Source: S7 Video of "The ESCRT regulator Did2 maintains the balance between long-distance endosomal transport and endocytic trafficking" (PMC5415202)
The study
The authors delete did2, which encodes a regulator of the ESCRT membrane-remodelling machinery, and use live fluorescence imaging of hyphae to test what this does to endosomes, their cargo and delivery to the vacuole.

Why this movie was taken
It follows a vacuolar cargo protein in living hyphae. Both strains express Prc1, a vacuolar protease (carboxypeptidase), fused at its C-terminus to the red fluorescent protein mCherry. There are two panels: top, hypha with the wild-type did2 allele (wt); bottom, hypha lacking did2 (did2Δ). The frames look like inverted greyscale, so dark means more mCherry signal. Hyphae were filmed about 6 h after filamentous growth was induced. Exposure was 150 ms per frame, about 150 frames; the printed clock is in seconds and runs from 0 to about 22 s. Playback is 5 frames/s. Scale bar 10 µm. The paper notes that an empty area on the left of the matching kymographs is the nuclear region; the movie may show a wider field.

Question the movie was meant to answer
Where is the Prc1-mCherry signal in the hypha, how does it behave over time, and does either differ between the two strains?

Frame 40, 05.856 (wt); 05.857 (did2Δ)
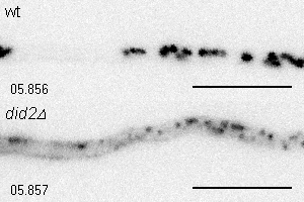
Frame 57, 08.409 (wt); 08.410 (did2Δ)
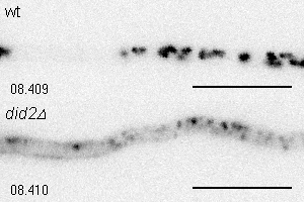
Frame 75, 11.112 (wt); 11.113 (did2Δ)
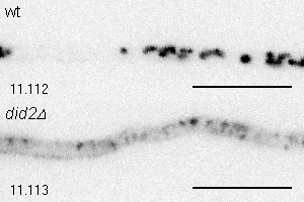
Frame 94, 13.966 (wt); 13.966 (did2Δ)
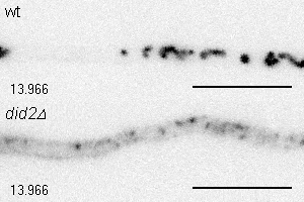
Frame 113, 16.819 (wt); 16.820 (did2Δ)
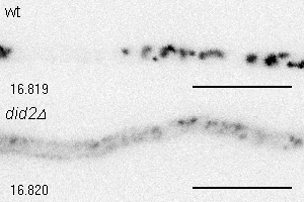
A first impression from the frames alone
A vacuole-like compartment is pulled off a lobe as a faint fast carrier leaves the same place in the opposite direction. Seen: from about 9.8 s the elongated Prc1 compartment moves about 1.2 µm away from the gap and leaves its small lobe behind. At nearly the same time a very faint punctum appears beside the lobe, runs into the gap (visible low in the gap at 10.5 s) and reaches the far side by about 12.4 s. Its speed of about 3.4 µm/s is at the fast end for early endosomes. Inference: a shuttling endosome may briefly dock on the vacuole and pull it, break a tether, or leave with a trace of Prc1, so endosome traffic could rearrange vacuoles and carry cargo away as well as toward them. This is one event, so coincidence is a serious alternative.

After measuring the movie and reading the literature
Passing carrier and vacuole shift: probably coincidence
In one hypha, a faint fast carrier passes a vacuole about 0.8 seconds before part of that vacuole slides the other way, but the carrier can be picked up about 14 µm further back at the same speed, so it most likely passed by rather than docked, and the link is probably chance.

The deciding experiment, two-colour imaging of endosomes and Prc1 in many hyphae, is not among the paper's movies, so this rests on one event in one hypha. Both movements are real; the proposed docking and pulling is not supported.

Seen: the Prc1 compartment beside the nuclear gap starts moving away from the gap at frames 67-68, travels 1.3-1.4 µm by frame 76, and leaves its small lobe behind. A very faint carrier crosses the gap along the lower edge at 3.5-3.6 µm/s in frames 64-83, far above shifted-time controls. That is faster than the paper's wild-type mean of about 2.1 µm/s, read from Fig 6H.

The first reader saw the carrier arise beside the lobe. After removal of the local median, a streak with the same speed lies on the other side of the lobe at x=195-262, frames 35-48, within 0.7 frame of where the gap track predicts. With the gap left out, none of 35 shifted copies of the upstream path scores as high. Two weaknesses remain: about 4 µm of the path shows no signal, and the stretch beside the moving body is within noise (2 of 35 copies as high). That this is one carrier is therefore a strong inference, not a continuous sighting.

The carrier passed the lobe 0.7-0.9 s before the body moved and was by then 2.5-3 µm away. Of five structures it passed, one moved; the other four shifted by 0.02-0.19 µm, no more than usual. After five other passages or candidates, most of them weak, the body moved at most 0.10 µm. The neck to the lobe had thinned and recovered earlier.

Against coincidence: this is the body's only large shift, and 7% of time windows hold one as large, with the window picked after seeing the event. Clearly visible Prc1 carriers are rare, three in the gap in 22 s, although in the Rab5a movie endosomes pass a point about once a second.

Untested: the carrier's identity and what moved the vacuole. No labelled rightward carrier stood out at that time; an unlabelled one is possible.

Fig 6F plots this recording, with this shift and an arrowhead on or very near this carrier. The paper takes such signals to be endosomes and does not discuss the shift. S2 Fig shows sideways shifts of vacuole-like traces in other wild-type hyphae. Endosome-driven motion of peroxisomes and lipid droplets is published for this fungus; this event adds no evidence for vacuoles.

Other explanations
1) Docking at the lobe then pulling or releasing it, as proposed (about 4%). For: close in place and time; a hidden 4 µm stretch means the upstream and gap tracks could be two carriers. Against: same speed and phase, 0.7-0.9 s lag.
2) Passing carrier disturbs the vacuole with a delay (about 6%). For: endosome traffic stirs peroxisomes and lipid droplets in this fungus (PMC4895713); body shift follows within a window that only 7% of times match. Against: 4 of 5 passed structures did not respond; 0 of 5 other passages or candidates moved the body; motion is directed and opposite to the carrier.
3) Another rightward motor or endosome drags the body (a cause of the shift that is compatible with coincidence). For: directed 1.3 µm in about 1.2 s. Against: no rightward Prc1 carrier stands out at frames 60-74 in six lanes, while the same scan finds the one at frame 21. An unlabelled one is not excluded.
4) Broken tether. For: the lobe goes from x=126 to 123 at frames 71-73. Against: the lobe wanders over this range earlier and the neck had thinned and recovered twice.
5) Noise or drift (rejected): neighbouring compartments do not shift together; the gap streak is far above null.

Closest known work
PMC5415202 (passages read, figures viewed): nearest; plots this carrier and this shift, interprets the carrier as endosome-borne Prc1, says nothing on the shift. Left as new: only the coincidence in time, which is not supported as causal. 
PMC4895713 (passages read): early endosome motility drives random motion of peroxisomes and lipid droplets in U. maydis; no vacuole passage found apart from none returned for that word. 
PMC5176036 (passages read): peroxisomes, lipid droplets and ER bind moving endosomes transiently; no vacuole passage found. 
PMC4148197 (passages read): endosome motility and maturation to vacuoles. 
PMC4674278 could not be opened. PMC9030024, opening seen only: kinesin linked to vacuole formation in U. maydis.

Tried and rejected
A single-pixel tracker gave 3.8 µm/s with large residuals because it jumped to noise; replaced by line and path fits. An edge measure of the body was unstable in frames 43-48; only frames 49 on are used. An apparent rightward carrier at frame 68.5 did not stand out after masking the main track. The injection control for x=20-115 is void, as the spot was injected only right of x=118. The first path score (2.49 per frame) included the bright gap part; repeated without it. Line fit for x=157-195 failed. Frame-21 and other control passages are mostly weak detections.

